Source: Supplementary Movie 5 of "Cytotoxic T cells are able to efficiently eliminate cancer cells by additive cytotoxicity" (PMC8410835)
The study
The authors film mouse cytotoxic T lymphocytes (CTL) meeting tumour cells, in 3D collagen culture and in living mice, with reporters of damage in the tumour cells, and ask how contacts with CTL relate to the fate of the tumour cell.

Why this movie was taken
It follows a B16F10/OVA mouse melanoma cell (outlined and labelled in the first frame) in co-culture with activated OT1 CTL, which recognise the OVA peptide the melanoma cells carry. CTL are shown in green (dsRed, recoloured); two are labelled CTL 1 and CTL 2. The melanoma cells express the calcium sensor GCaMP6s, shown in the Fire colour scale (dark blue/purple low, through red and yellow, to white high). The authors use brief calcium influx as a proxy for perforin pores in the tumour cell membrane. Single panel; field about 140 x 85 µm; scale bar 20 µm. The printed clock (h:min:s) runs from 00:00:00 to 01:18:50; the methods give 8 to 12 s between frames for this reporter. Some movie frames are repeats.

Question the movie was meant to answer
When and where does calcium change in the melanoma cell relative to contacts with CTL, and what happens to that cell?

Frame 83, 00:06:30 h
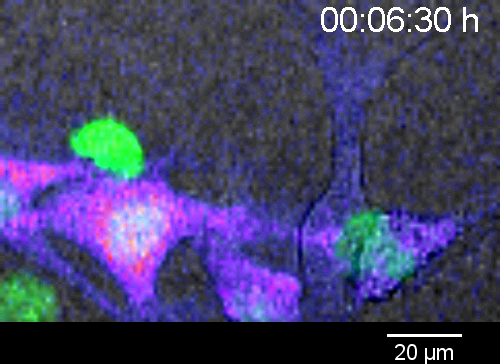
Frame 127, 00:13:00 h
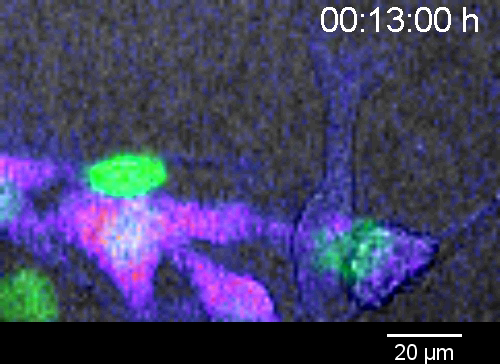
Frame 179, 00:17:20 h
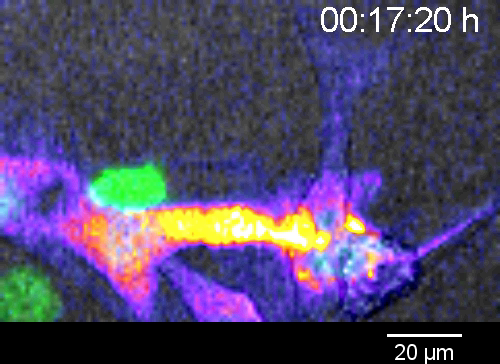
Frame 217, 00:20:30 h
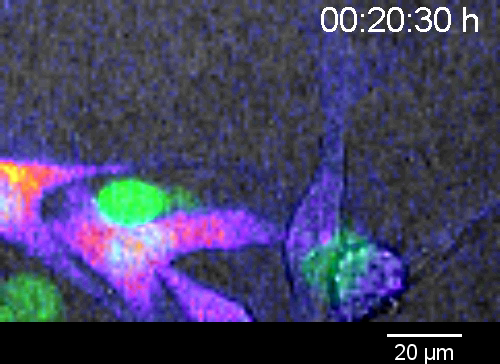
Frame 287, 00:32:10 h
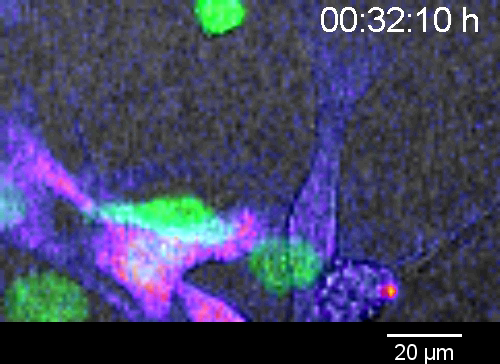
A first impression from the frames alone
The target may lose or abandon its distal process at the CTL 2 hit site. Seen: at 1:40 GCaMP6s fills the process past CTL 2 and out into the thin distal filament. At 17:20 the surge again reaches around CTL 2 and weakly into the filament. By 17:30 the signal around CTL 2 has largely gone while the proximal process stays high, and by 20:30 the process appears to end bluntly before CTL 2. At 41:50-43:30 the filament appears continuous with the granular cell and is mildly raised there. Inference: the distal part may have been pinched off, or withdrawn, after a local hit, removing damaged membrane from the cell. Alternatively, the filament always belonged to the granular cell, in which case the 1:40 event loaded more than one cell. The notes treat the process as only shortening and do not settle who owns the filament. Thin process may also simply be too dim to see at rest.

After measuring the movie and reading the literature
Dim process mistaken for a lost one
In one filmed melanoma cell, the far arm that seems to vanish after a killer T cell hit already looked just as short before the hits, because it is too dim to see between calcium surges, and the thread beyond it often flashes on its own.

What cannot be tested comes first. The movie has no volume label and, after 17:20, no calcium event that fills the far process, so whether it stayed attached after the second hit is not proven. Everything below is one cell, one process and two strong hits.

The first reader saw real events. Calcium rises beside CTL 2, and ten seconds later fills the target's process and a thin filament beyond it. At 17:20 this recurs, and the part near CTL 2 fades faster than the rest.

The pixels do not show that a part was lost. GCaMP6s is dim at rest, so the process seems to stop where it becomes too thin to see. The half-height end lies at 252 px before the first hit, 254 px just before the second and 257-260 px after it; the hit itself pushes the visible end to 431 px. The blunt end at 20:30 is thus the resting picture, also visible in Fig. 5a before the second hit. The hidden stretch relit 16 min after the first hit, so it was probably not shed then.

Some measurements point the other way. The second hit lit the far side less, the far side cleared faster, the spot touching CTL 2 had faded before that hit, and one coarse tip series shortened by 13 px. The last was not reproduced. The clearance falls smoothly along the process with no step at CTL 2, which fits a thinning process better than a cut; that cause is inferred. Earlier coupling along the process is weak evidence because a control region also correlated.

The filament is partly independent. In the first 19 minutes 4 of its 6 flashes had no rise in the target's process, and 2 of 4 process events did not reach it; both strong hits lit both. It follows the granular neighbour's retreating corner and lights beside that cell near 42 min, like a retraction fibre. Yet that cell's tip stayed quiet in all 4 solo flashes, so ownership is only favoured. Local transients in the target's own thin process, an off-screen cell, or one T cell hitting two overlapping cells remain possible.

The paper reports local influx that spreads, and spontaneous transients; the passages and figures opened do not address process loss. Shedding of pores from thin protrusions is known for a bacterial toxin. I score the claimed loss as not real: a visibility effect, with an unsettled filament. A volume label would decide the rest.

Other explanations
A. Pinching off or abandonment at hit 2 (about 7%). For: faster distal clearance, weaker far filling, no coupling seen after 18 min. Against: the resting end and the distal resting signal are unchanged; decay is graded, not stepped; coupling across the neck-distal boundary was also absent at 3-11 min (r=0.02-0.12), when the process could still fill later; no fragment seen. Detachment cannot be excluded because no later event fills the far part.

B. Gradual withdrawal of the hidden tip with CTL 2 before hit 2 (about 35%, compatible with the main explanation). For: the spot at CTL 2 faded before hit 2; CTL 2 moved left. Against: overlap with the spindle cell; the resting visible end did not retreat.

C. The filament is the target's own process, with local transients that fail to spread (about 30%). For: both of 2 strong hits light it; the authors' outline runs to the right edge; the granular tip is silent in the solo flashes. Against: 2 of 4 process events do not reach it; it follows the granular cell's corner.

D. CTL 2 hits two cells at once, target and filament owner (about 40%, inferred). For: co-lighting in 2 of 2 strong hits although the filament is otherwise independent; patches over the granular cell at frame 178. Against: no whole-cell rise in the granular cell; optical overlap or a gap junction would look alike.

E. The filament belongs to an off-screen cell (about 15%). For: the 13:50 event is first strong in the far half. Against: the 42 min events start beside the granular cell.

C and E are alternatives; D overlaps them.

F. Display: held images lengthen events and the scale is near its top at the hits, so decay fractions are approximate.

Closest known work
Nearest opened paper: PMC3931818 (opened in part). Streptolysin O pores are quarantined in spots or thin outward protrusions and shed as microvesicles; pores in neurites and blebs are repaired locally. Same: local pore repair in thin processes, the idea behind the finding. Differs: bacterial toxin, annexin reporter, small vesicles rather than a whole process. Since loss is not shown here, nothing is left as new.

PMC8410835 (opened by keyword; source): same cell; local influx that spreads and recovers; spontaneous transients. Differs: no statement on process loss or filament ownership.

PMC9395514 (opened in part): commentary on endocytic repair of perforin pores; cites ESCRT repair against T cells (Ritter 2022, not opened). No process loss.

PMC13396504 (abstract only): cholesterol-dependent repair of perforin damage.

Searches for pinching off after CTL attack and for isolated calcium flashes in thin fibres found no match; this is a limited search.

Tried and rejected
- Shortening after hit 2: a coarse series fell from 271 to 258 px; finer windows and a half-height measure show no retreat.
- Loss of correlation after 18 min as disconnection: rejected, because it was also near zero across the neck-distal boundary at 3-11 min.
- Coupling at 11-13 min as proof of continuity: downgraded, because the spindle-cell control also correlates at 0.62.
- Faster distal decay as severing: rejected because it is graded.
- The claim that the filament is certainly the granular cell's fibre: narrowed, because the granular tip did not rise in any of 4 solo flashes.
- The 42 min flash as evidence of independence: not counted, since the target had moved out of the process ROI by then.

